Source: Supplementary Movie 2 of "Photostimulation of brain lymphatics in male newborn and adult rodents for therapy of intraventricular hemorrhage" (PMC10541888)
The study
The authors test what transcranial near-infrared light (1267 nm photostimulation) does to lymphatic drainage of the brain in adult mice and newborn rats with blood injected into a brain ventricle. Meningeal lymphatic vessels are hard to film live, so they use mesenteric lymphatic vessels as a model of lymphatic function.

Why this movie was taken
It is the recording after photostimulation (3 J/cm2, similar to the dose at the brain surface); Supplementary Movie 1 is the recording before. It shows a mesenteric lymphangion, probably of an adult mouse (species not stated for this assay). It is a single grayscale panel with no fluorescent marker. The methods describe transmitted-light microscopy with a 10x lens at 40 frames per second, although the text and figure legend call the assay OCT. The green line is drawn across the vessel; the red dots appear to be the software-detected positions of its two walls, whose separation gives the diameter. No clock or scale bar is visible; many frames in the file are repeats.

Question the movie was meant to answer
How does the diameter of the lymphatic vessel behave over time after photostimulation?

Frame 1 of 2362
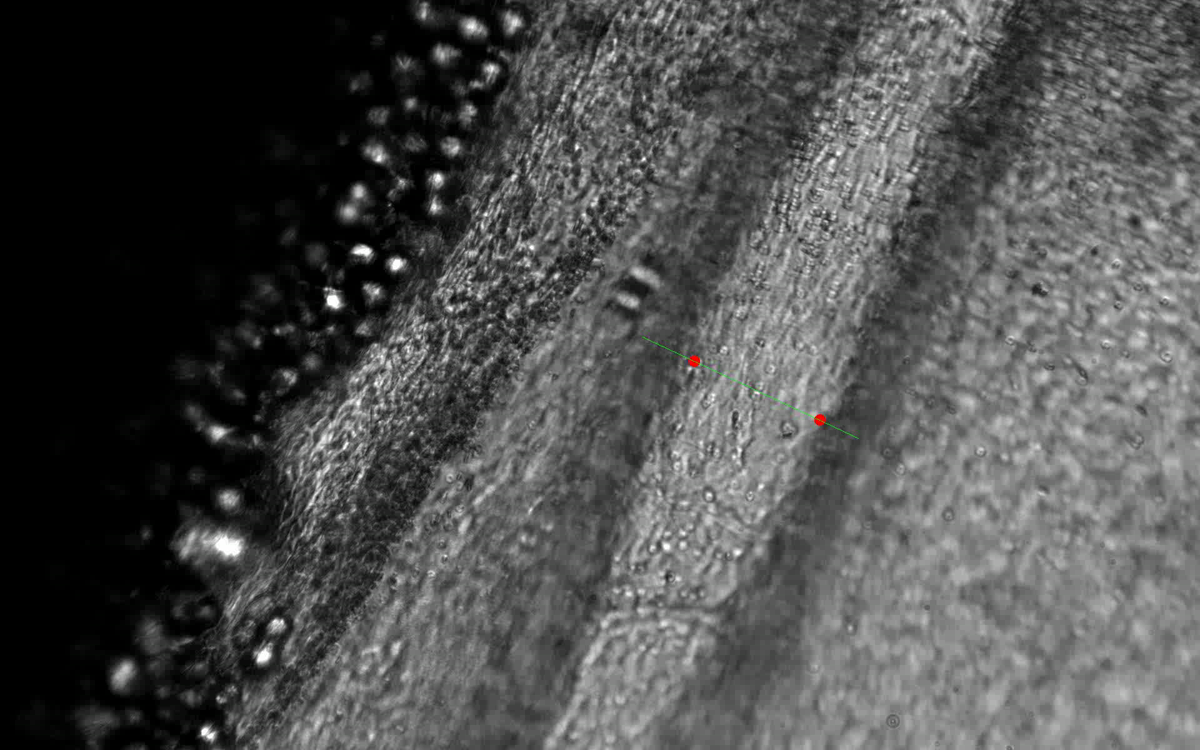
A collecting lymphatic of the mesentery carries lymph, with its suspended immune cells, away from the gut. Its wall is a thin endothelial tube wrapped in lymphatic muscle, and each segment between two one-way valves, a lymphangion, works as a small pump. In collecting lymphatics generally, muscle action potentials open calcium channels and drive brief contractions, while stretch raises their rate and endothelial nitric oxide favours relaxation. The experiment asks how this wall behaves after 1267 nm light, with diameter as the readout. Near-infrared light could act through nitric oxide or muscle calcium handling, but diameter alone cannot separate these.

Here the lymphangion lies open, a pale, translucent lumen between two darker wall bands, with the wall markers well apart. Small round cells, probably mostly lymphocytes, are scattered through the lymph rather than packed as in blood. The denser, granular strip running alongside is probably a blood vessel filled with red cells, and the refractile globules at the tissue edge are probably fat cells. A faint curved line crossing the lumen farther along the vessel may be a valve leaflet, though this is uncertain. One frame cannot tell whether the muscle is relaxed, filling or about to contract, nor which way lymph moves; this width is only the starting reference.

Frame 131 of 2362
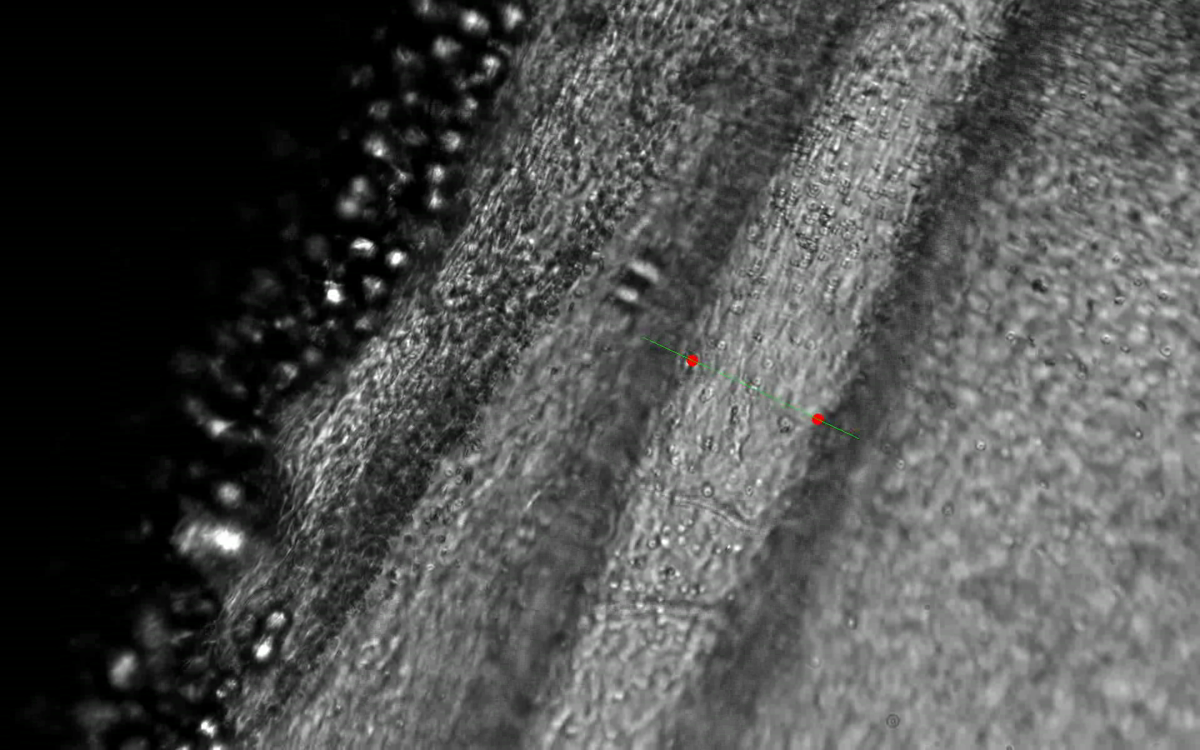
The lymphangion is in a quiet stretch: its muscle holds a steady tone and no contraction occurs, while lymph inside it drifts backward and then turns. Wall separation stays practically the same. Most cells in focus keep their places relative to the wall, so they are probably resting on or in it, but a few free cells do travel. One moves from the transverse line past the curved line toward the measuring line, slows to a near stop, and heads back the other way just before the interval ends. Lymph is therefore sloshing under small pressure differences, not standing still.

The neighbouring granular strip keeps the same texture throughout. If it is a blood vessel, its red cells are not visibly flowing; packed tissue would look the same.

The curved line across the lumen appears and fades repeatedly, and both it and the transverse line change more than the wall texture between them. That favours thin valve leaflets moving in the lymph over a focus change. A free cell crossing backward suggests the valve, if it is one, stands open. Models describe lymphatic valves that rest open and allow some backflow (PMC6650476). Quiet pauses are normal in collecting lymphatics, so this says nothing yet about the light's effect.

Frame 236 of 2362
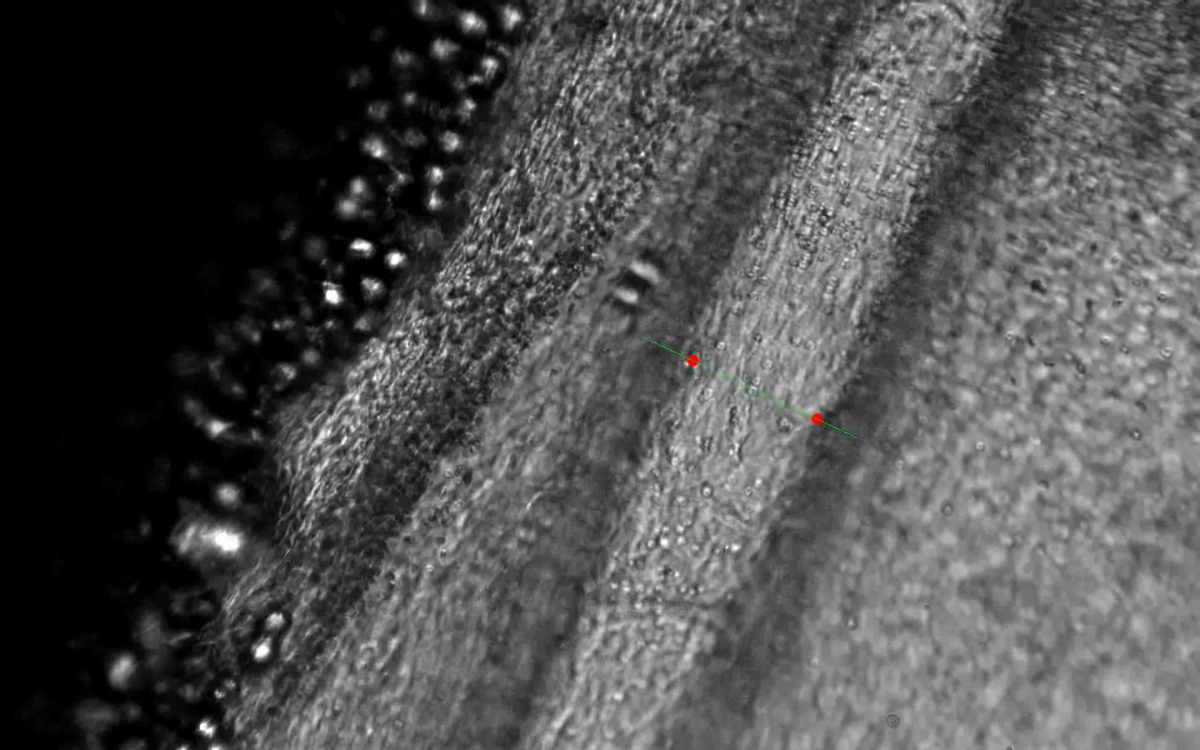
The lymphangion stays relaxed while lymph now runs in one direction. Its muscle holds the same tone: the distance between the walls varies only by a percent or two, with at most a slight narrowing in the last frames, so the light has not produced a visible step in tone over this interval.

Several free cells travel from the measuring line toward the curved line, and at least two go past both lines, reversing the earlier backward drift. Lymph is thus passing through a relaxed segment, probably driven by pressure from a neighbouring segment. The many cells that do not move, including the cluster farther along the lumen, are therefore attached to or embedded in the wall; nearly stagnant lymph no longer explains them.

The curved line is sharp midway and faint at the end while the texture around it stays in focus. This fits a leaflet edge moving in the stream better than a focus change, although an unlabelled line cannot be identified for certain. None of this is pumping at the measuring line: the walls there have not yet moved to match the flow.

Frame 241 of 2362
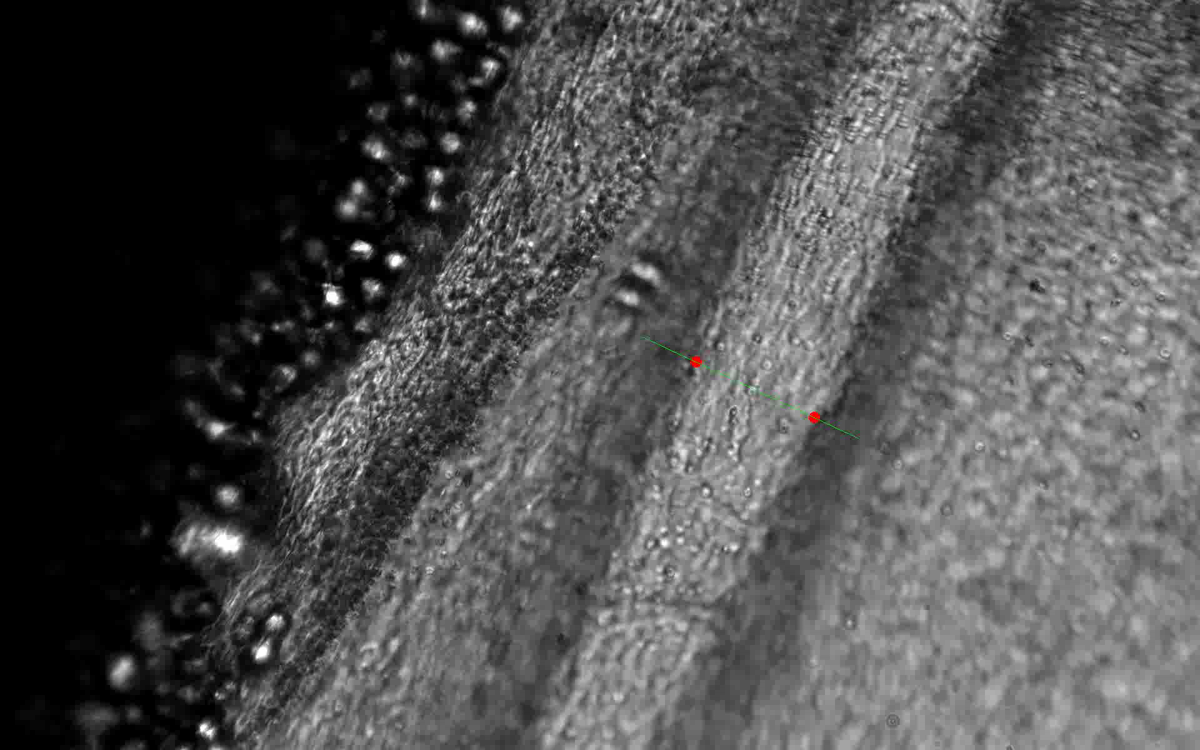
The lymphangion has probably begun to contract: its muscle is shortening around the lumen, ending the quiet stretch. Both walls move inward, so the vessel narrows by about 5% at the measuring line instead of shifting sideways as a whole. Most of this narrowing comes early and then nearly levels off. Beyond the line, on the side where cells are more crowded, the lumen also looks slimmer and lengthwise streaks sharpen, perhaps because the shortening muscle folds the inner lining, although wall movement through focus could add to this.

In collecting lymphatics, such fast narrowing usually follows an action potential that lets calcium into the muscle. That trigger is not visible here. If the segment keeps its length, a 5% loss of width would expel about a tenth of its local volume, yet cells beside the line barely move lengthwise. This favours their being attached to the endothelium. No valve movement or flow direction is clear, and one onset cannot show whether the light changed pumping.

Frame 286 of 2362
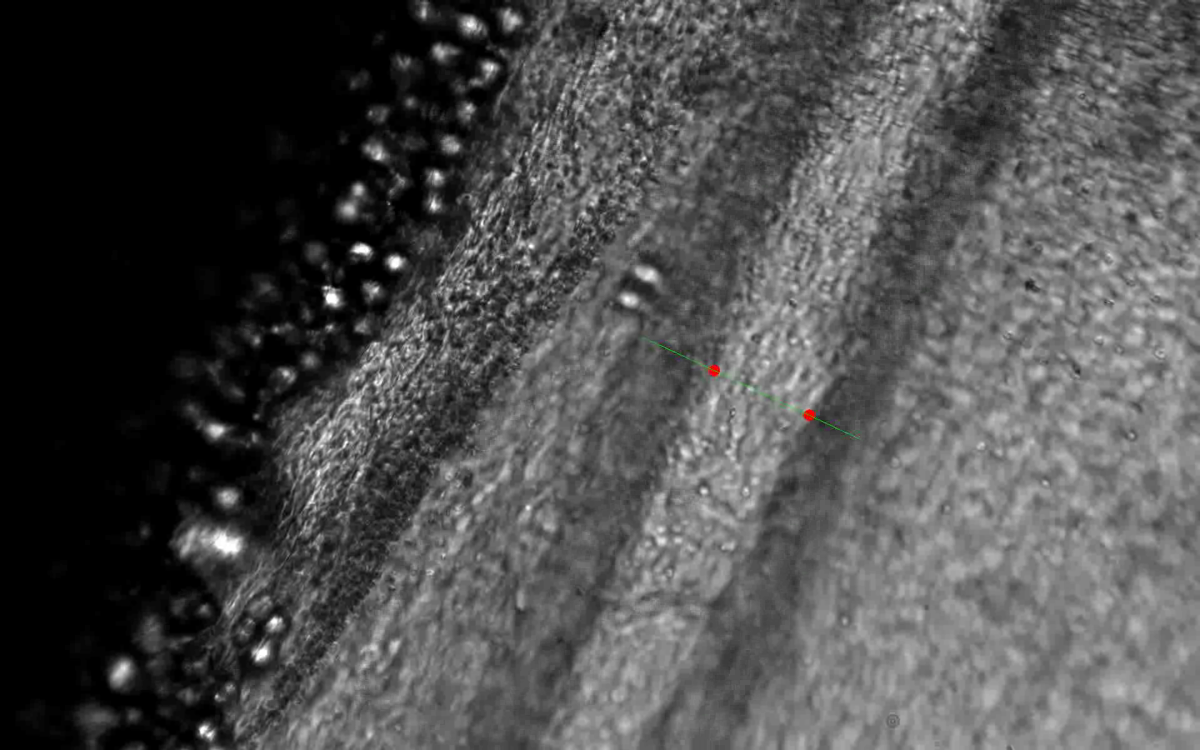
The lymphatic muscle is now in a full contraction, which confirms the onset suspected earlier. The lumen at the measuring line loses about another fifth of its width, ending nearly a quarter below rest; most of this comes early, then the vessel holds almost steady at its narrow width. The levelling in the last note was therefore only a brief slowing. Narrowing starts nearly together along the whole visible vessel, as expected if the muscle cells are electrically coupled, and is deeper, about a third, in the part away from the valve-like lines.

Both walls converge. At the measuring line the wall nearer the granular strip travels farther, but elsewhere the opposite wall moves as much or more, and the mesentery on that side is drawn slightly toward the vessel. Firmer tethering of one side does not explain this.

If the lumen is round and keeps its length, local volume at the line falls by roughly 40% from rest, a substantial pump stroke. Cells near the line mostly draw inward with the wall, strengthening the case for attachment. The transverse line loses contrast as the vessel narrows, from leaflet movement, folding or a shift through focus. No free cell can be followed during the stroke, so ejection direction and any effect of light remain unresolved.

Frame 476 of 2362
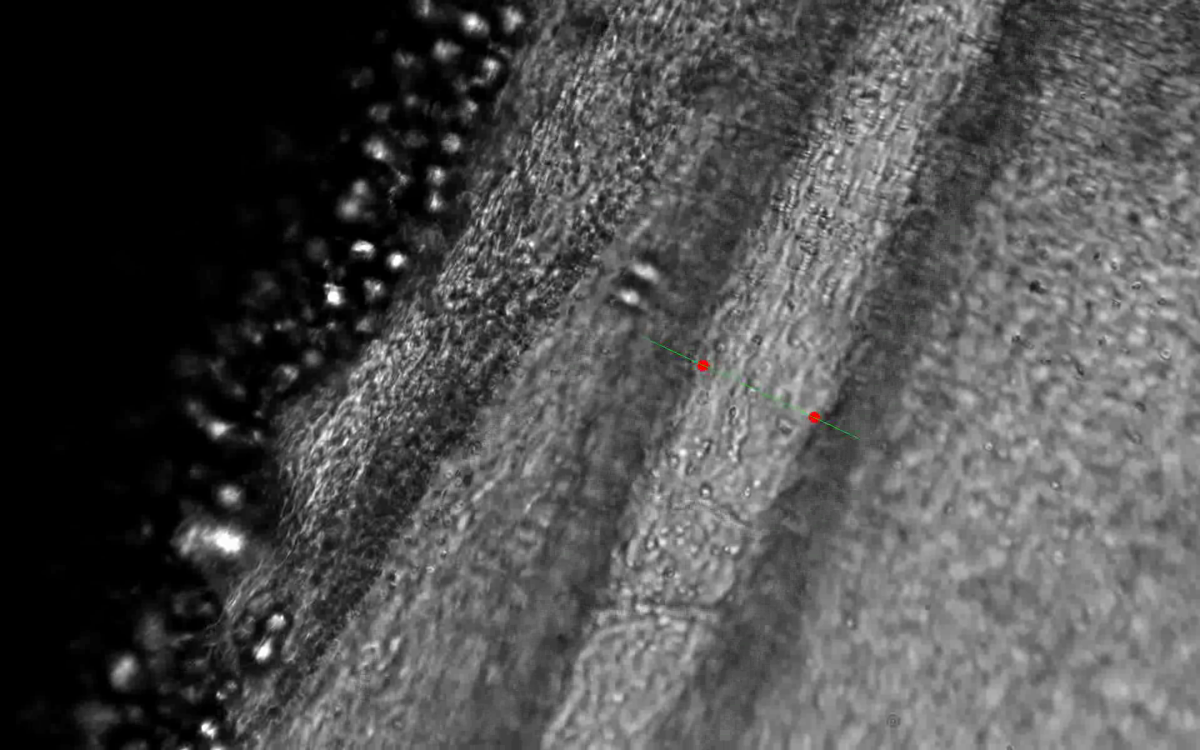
The lymphatic muscle holds its contraction early in this interval, then relaxes gradually, so the segment passes from its narrow phase into refilling. The lumen creeps open before widening faster toward the end, and recovers about half of its lost width, remaining roughly a tenth below rest. The wall marker nearer the granular strip jumps outward about two thirds of the way through; the lumen itself widens smoothly there, so the jump is the software changing edge and not a sudden release.

In lymphatic muscle generally, relaxation follows repolarisation and calcium removal, while elastic recoil and incoming lymph reopen the lumen. The gradual start suggests tension fading over time, not an abrupt switch. If the segment is round and keeps its length, local volume rises by roughly a third. No free cell can be followed during the hold or the early reopening, and the attached cells shift little lengthwise, so inflow direction is not visible here.

The transverse line regains its contrast as the lumen widens, and the curved one flickers throughout. Leaflet motion, wall folds and focus all remain possible for the slow change. Whether light prolonged the hold or aided relaxation cannot be judged from this beat.

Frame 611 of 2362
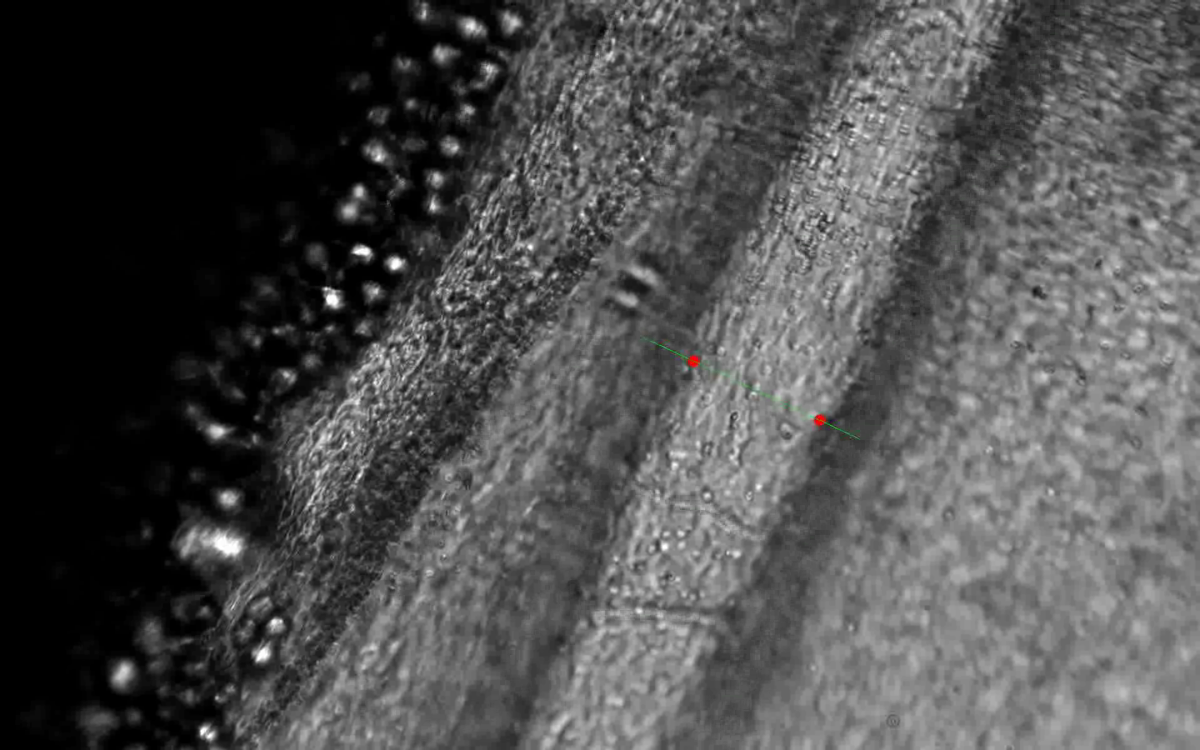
The lymphatic muscle completes its relaxation and the lymphangion refills to about its resting width, so one full pump cycle is now visible. The lumen widens by about 8–14%, depending on the level along the vessel, quickly at first and then tapering to a plateau. The wall marker nearer the granular strip jumps early on, which makes the first part look more abrupt than the lumen shows. If the segment is round and keeps its length, it regains roughly a fifth to a third more local volume. The plateau probably reflects a balance between filling pressure, residual muscle tone and the wall's passive stiffness.

The return to baseline means this contraction left no lasting change in tone. Free cells now come into view and travel toward the curved and transverse lines, the same direction as before the beat. Lymph is therefore entering from the end away from those lines, and the segment fills while lymph flows through it. Attached cells spread apart with the wall and keep their order.

The curved line keeps flickering after the width has settled, sharper at some moments than others, as a leaflet edge moving in the flow would. Beat frequency needs the next contraction.

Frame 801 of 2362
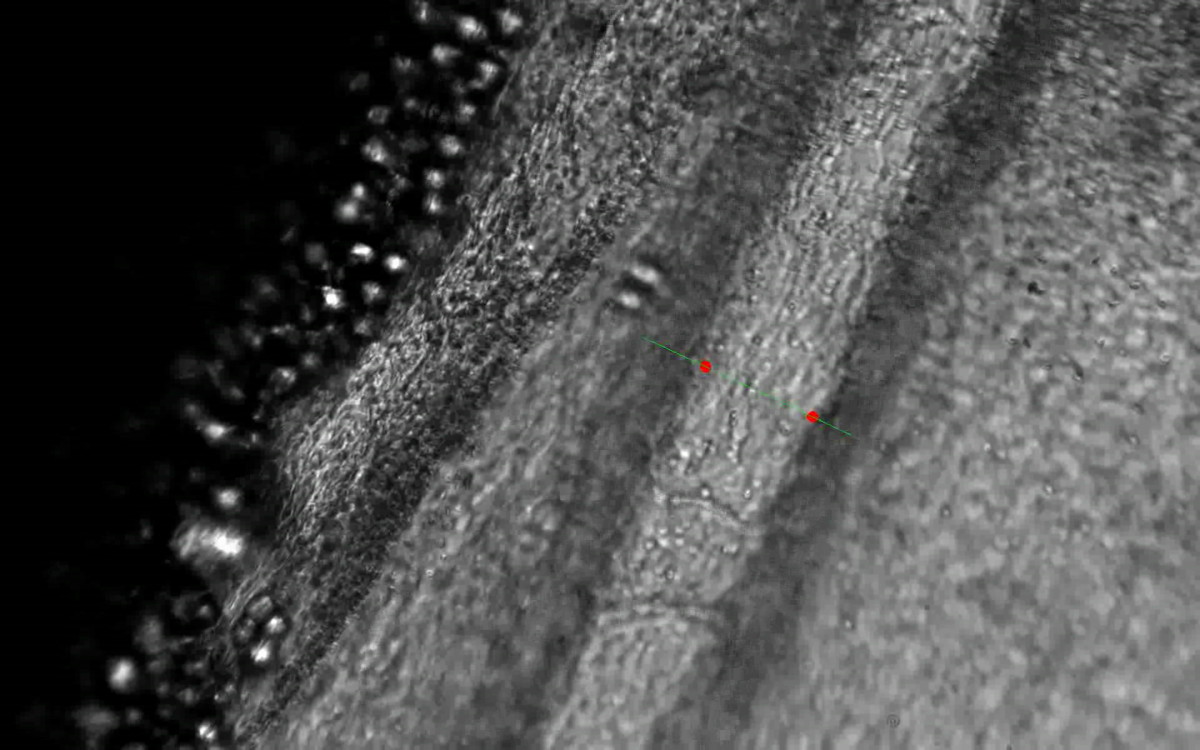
The lymphatic muscle stays relaxed through most of this interval while lymph runs through the segment, then starts a second contraction near its end, showing that the lymphangion beats repeatedly. The wall separation holds at resting width, then falls by about 15%. If the segment is round and keeps its length, that removes nearly 30% of its local volume. The first beat narrowed by nearly a quarter, so this one may still be deepening or may be weaker.

Several free cells stream toward the curved and transverse lines, and some pass both. They are fast at first and slow down markedly before the contraction, one almost stopping near the curved line. Inflow is probably fading as the segment reaches its full width and pressures even out, or as outflow meets resistance beyond the lines.

The rest ends abruptly, with narrowing starting within a few file frames along the visible vessel, which suggests that pacemaking muscle reached threshold and coupled cells fired nearly together. The onsets lie roughly 540 file frames apart; one interval cannot show an effect of light. The curved line is sharper as the vessel narrows, though it also flickers at rest, so this alone does not tie it to the beat. Ejection direction during the stroke itself is not visible.

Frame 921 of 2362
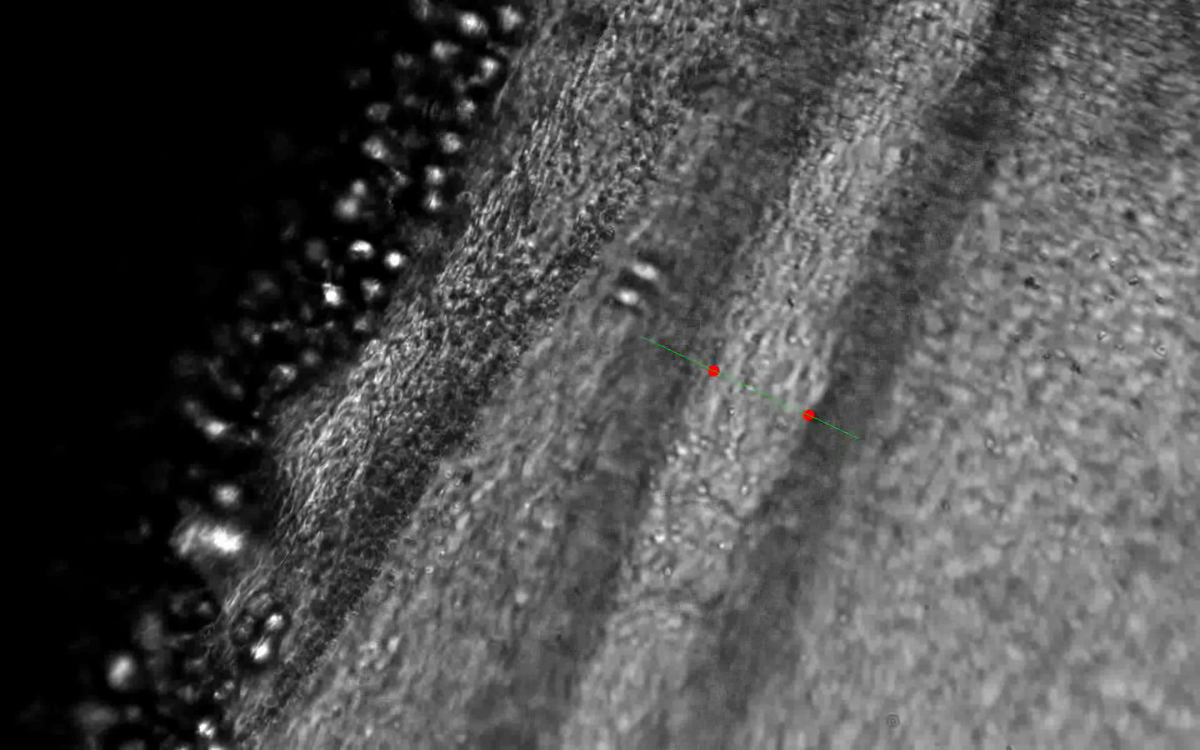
The lymphatic muscle finishes its second contraction and holds it. The lumen loses about another 11% of its width, nearly all of it early, then stays narrow, roughly a quarter below rest. This settles the earlier doubt: the second beat was still deepening and reaches about the same depth as the first. Similar depth suggests the muscle is recruited to a similar degree each time, against a similar load. If the segment is round and keeps its length, local volume is again about 40% below rest at the line, and the loss is larger in the part of the vessel away from the valve-like lines.

The hold probably reflects sustained calcium entry and crossbridge tension, with little relaxation yet. Both walls contribute; which one travels farther differs from level to level along the vessel.

The transverse line bows and loses about a third of its contrast during the hold, as in the first beat, while the curved line weakens less. Recurrence links this to the contraction cycle, but pressure-driven leaflets and wall movement through focus both fit. The free cells that streamed before the beat are no longer seen, and attached cells keep their order, so ejection direction stays hidden.

